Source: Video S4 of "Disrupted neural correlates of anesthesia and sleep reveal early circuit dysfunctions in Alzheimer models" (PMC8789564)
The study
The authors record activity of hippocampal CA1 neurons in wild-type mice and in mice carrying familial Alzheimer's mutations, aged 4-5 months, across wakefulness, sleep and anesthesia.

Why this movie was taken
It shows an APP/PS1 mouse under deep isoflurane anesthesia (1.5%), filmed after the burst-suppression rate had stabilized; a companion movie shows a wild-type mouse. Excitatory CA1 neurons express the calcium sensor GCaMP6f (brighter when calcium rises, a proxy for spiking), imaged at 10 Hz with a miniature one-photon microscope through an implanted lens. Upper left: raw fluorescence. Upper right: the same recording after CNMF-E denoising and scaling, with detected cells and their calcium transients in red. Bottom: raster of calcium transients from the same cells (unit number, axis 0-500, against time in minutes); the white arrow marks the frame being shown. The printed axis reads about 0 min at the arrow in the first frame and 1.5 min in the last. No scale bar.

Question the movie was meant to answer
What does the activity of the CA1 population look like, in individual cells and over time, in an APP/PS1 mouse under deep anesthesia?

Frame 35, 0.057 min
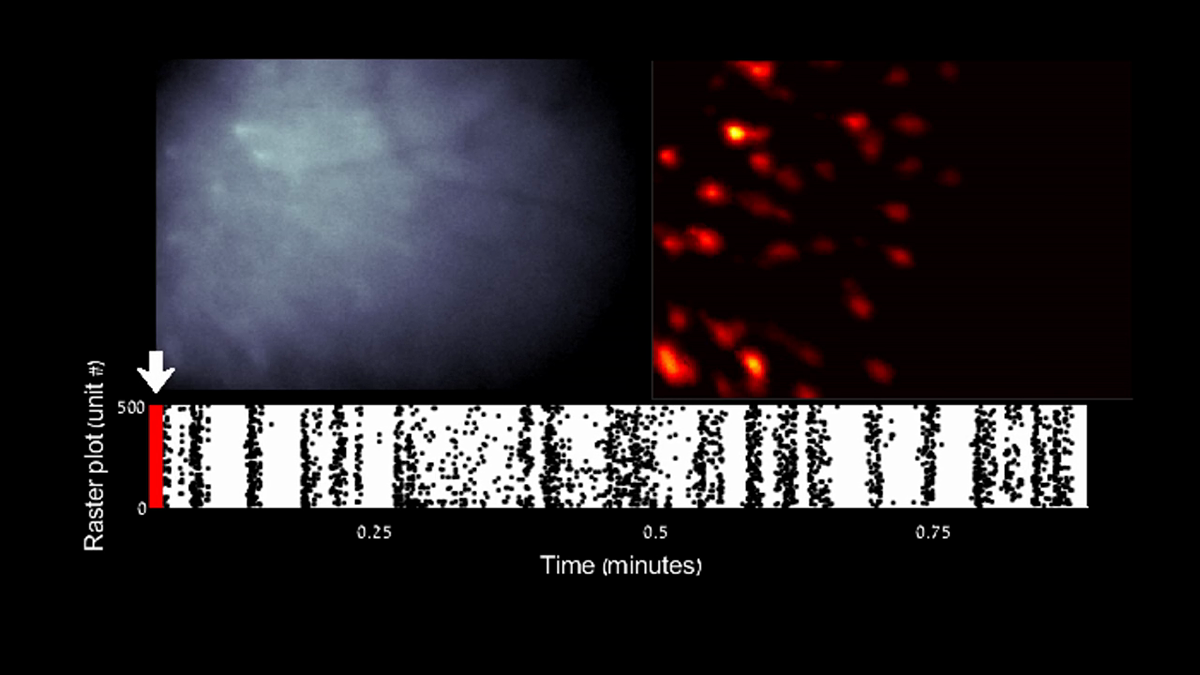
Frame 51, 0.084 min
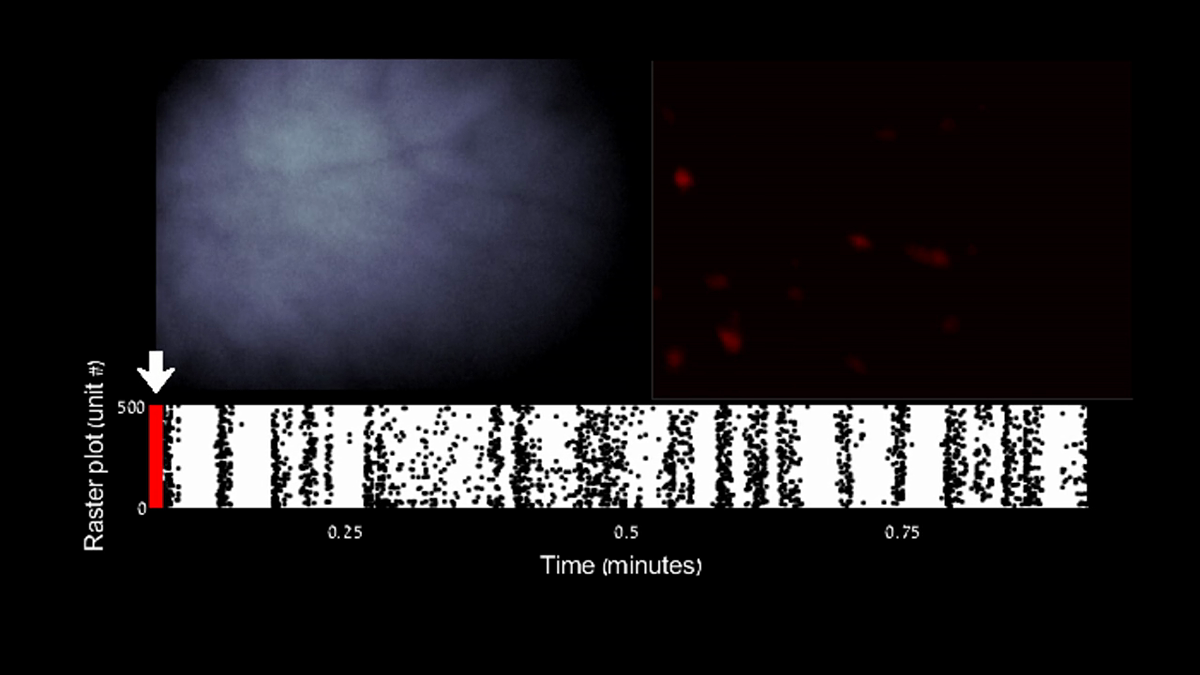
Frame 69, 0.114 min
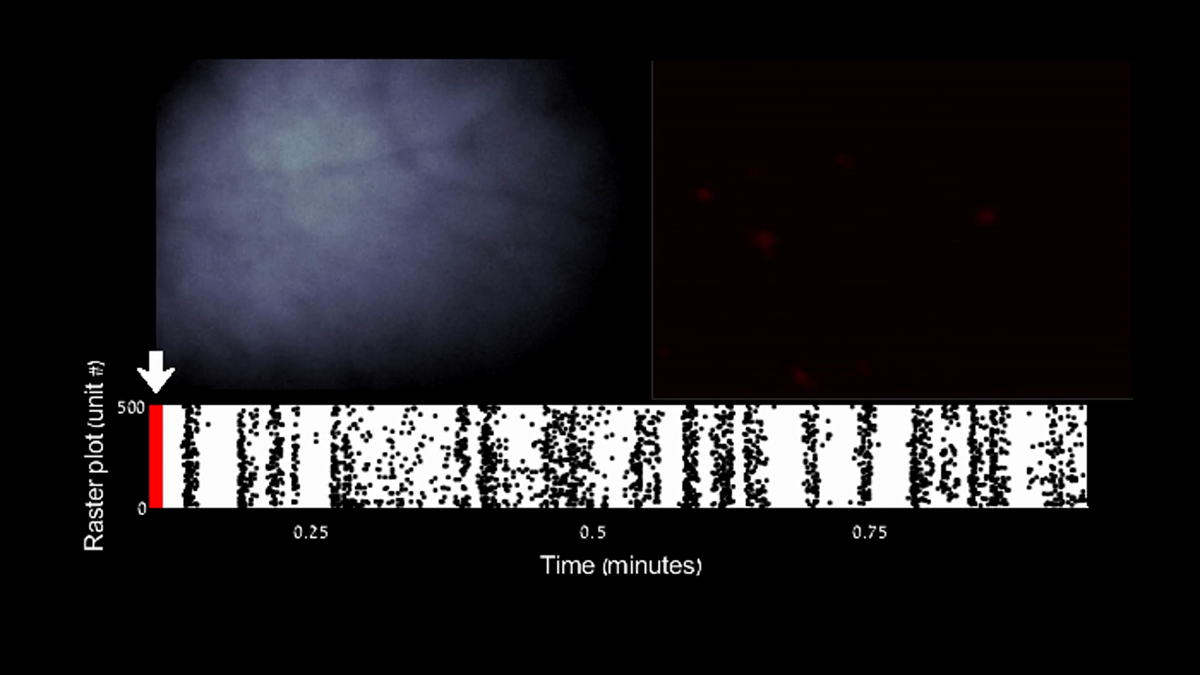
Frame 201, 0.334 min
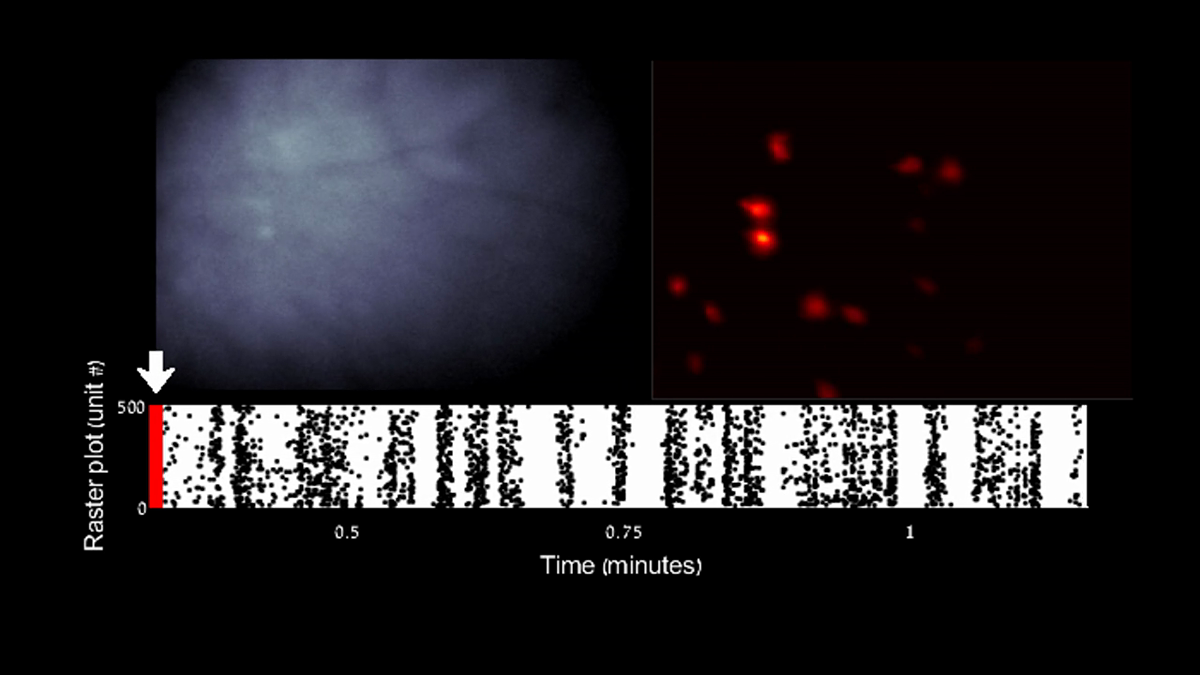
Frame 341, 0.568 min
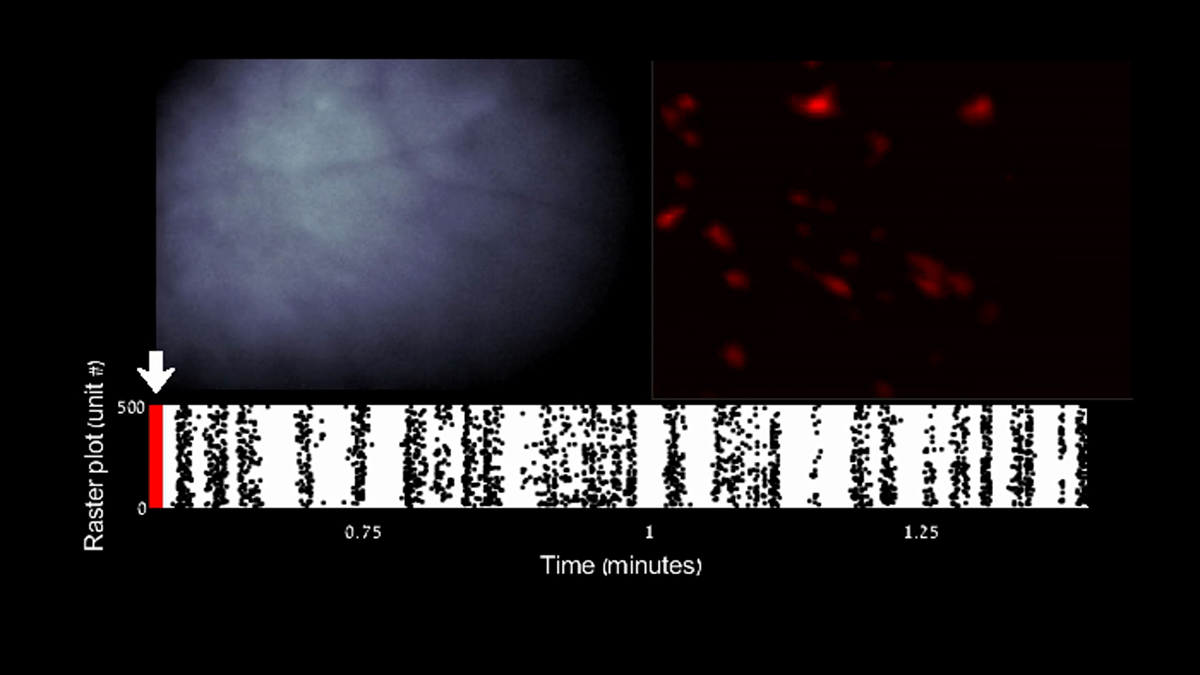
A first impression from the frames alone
A small set of CA1 cells seems to reassemble three times in 13 s during low-activity moments. Seen: each of these frames has roughly a dozen lit cells, and about five positions coincide in all three. At 0.334 min (frame 201) the margin cell, its lower neighbour and one lower-middle cell are lit again. The frames between, at 0.384 and 0.471 min, show mostly other cells, so this is not lingering indicator, which halves in about 0.2 s. Rough estimate: with some 280 resolvable cells, two random dozens should share fewer than one cell, so five shared three times is far above chance. This differs from the notes, where large consecutive bursts share cells only at chance. Inference: strong volleys may recruit cells almost at random, while weaker activity replays a preserved assembly, perhaps linked by common CA3 input. A few very excitable or easily detected cells could look similar.

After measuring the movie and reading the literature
Same few hippocampal cells return between network bursts
In one 90-second clip from one deeply anesthetized Alzheimer-model mouse, a single 18-second spell lacked the usual silence between hippocampal bursts, and a small group of cells kept returning between bursts during that spell but not outside it.

Under deep isoflurane, CA1 in this APP/PS1 mouse alternates between population volleys and near silence. The first reader saw five cells lit together at frames 181, 257 and 307 and proposed that weak activity replays a preserved assembly. The recurrence is real; the assembly reading is not supported. What follows rests on one spell in one mouse, without LFP.

I separated the denoised view into 353 cells. The five positions match in 3 of 3 frames, and raw fluorescence agrees at 5 of 5 sites. Signal falls to 0.44 in 0.2 s, so these are new events.

Recurrence is confined to one block, frames 163-345. Inside, small events share cells four times more than rate- and size-preserving shuffles allow (117 vs 29); outside they are at chance (1.05x). Nineteen cells chosen from the first part supply 21 of 69 later low-activity onsets, 68 of 558 in-block burst onsets and about 5% outside; six splits elsewhere give 0-2.6%. Seven of eight denoised settings and three of three raw-only ones agree in exceeding the outside share, but the preference for intervals over bursts is weak at the highest thresholds.

The block also has the shortest silences: 0.6 s at most, against 1.8-2.8 s elsewhere, at an ordinary onset rate. I therefore favor a temporary state in which a small subset, 5-21 cells depending on settings, is over-represented between volleys.

Several results limit this. Only three of the five named cells belong to the 19. Given in-block rates, the five fire together no more than expected, pairs show no excess coincidence, and no order repeats. The subset also gains in in-block bursts. Another scattered period near 0.9-1.0 min brought no recurrence (0 of 11), so shortened silence may not suffice. Larger events in the subset (1.45x vs 1.00x) suit a passing rise in its excitability or drive. Anesthetic depth and CA3 input are untested.

Lateral drift is negligible; brightness rises about 9% and the structural image changes slightly, so a small axial shift is not excluded. Neither of two other movies repeats the block: wild-type deep isoflurane has few cells and awake APP/PS1 shows only short-lag similarity. No genotype effect can be claimed.

The source paper counts microstates and burst sizes (Figures 4, S7, S8) but does not identify this subset or spell. The nearest result, in cortex, already shows suppression-related neurons recalled at short intervals; this is a hippocampal case of that kind.

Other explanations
1. A preserved assembly replayed whenever activity is weak (first reader; about 10%). For: identity recurs over 5-13 s. Against: small events outside the block overlap at 1.05x; no excess pair coincidence given in-block rates; no order.

2. Permanently excitable or easily detected cells (about 5%). For: three of the five rank 7th to 16th of 353 in onset count, and all five are lit unusually often. Against: 4.0x survives rate-preserving swaps; the 19 cells give about 5% outside.

3. Temporary excitability of those cells without a change of network state (about 20%; hard to separate from the favored reading). For: event amplitude 1.45x in the block vs 1.00x in others; their share of in-block bursts also rises; scattered activity elsewhere lacked recurrence. Against: the block coincides with shorter silences across the population.

4. Optical or processing artefact (about 5%). For: quiet-frame raw brightness 97 vs 89; sharpness 0.0181 vs 0.0192-0.0193; structural correlation 0.983-0.986 vs 0.992. Against: lateral shift 0.1 display pixel or less; raw traces match at five sites and a raw-only map shows the block. A slight axial shift is not excluded.

5. Afterglow: excluded by the 0.2 s decay.

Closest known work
PMC13333928 (passages read), nearest: under isoflurane burst suppression, cortex-wide imaging separates burst-related from suppression-related neurons; recently recruited neurons are more likely to be recalled, less so at longer intervals. Same: cells active between bursts recur for a limited time. Left as new: the site (CA1), and confinement of the recurrence to one 18 s spell of shortened silence, seen once.

PMC8016109 (passages read): isoflurane and other anesthetics decorrelate and fragment CA1 activity. Same region and drug; the passages read describe no recurring between-burst subset.

PMC8387150 (passages read): CA3 cells under 1-2% isoflurane and awake are co-active above chance, with pairs stable over days. Bears on CA3 drive only as a possibility.

PMC6476345 (passages read): alternating populations in synchronized states in rats; mentions LOW states and small-irregular activity. A lead.

Small-amplitude irregular activity in rat CA1 (Jarosiewicz and colleagues) is recalled from memory; searches did not return it and PMC5037107 was not in the collection. Untested.

PMC9723144 (APP/PS1 hippocampal imaging by state): abstract only.

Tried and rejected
- Fixed firing order: rho about 0.2, not significant.
- Tight co-firing beyond in-block rates: absent.
- Spatial clustering of the 19 cells: p about 0.23-0.25; slight rightward bias, p 0.04.
- A second block: none stands out in the maps or six split controls.
- First frame-matching counts included constant image-edge components, later removed.
- Mean denoised similarity (in 0.045, out 0.048) shows no excess; it is dominated by silent frames. Raw gives 0.064 vs 0.004.
- Raster stitching blurred in the middle, so not used for cell identity.
- Only every second frame was decoded: timing limited to 0.2 s.
- Not run: leave-one-episode-out selection, an event-clustered error estimate for the held-out test, and a second recording in this condition (none available).

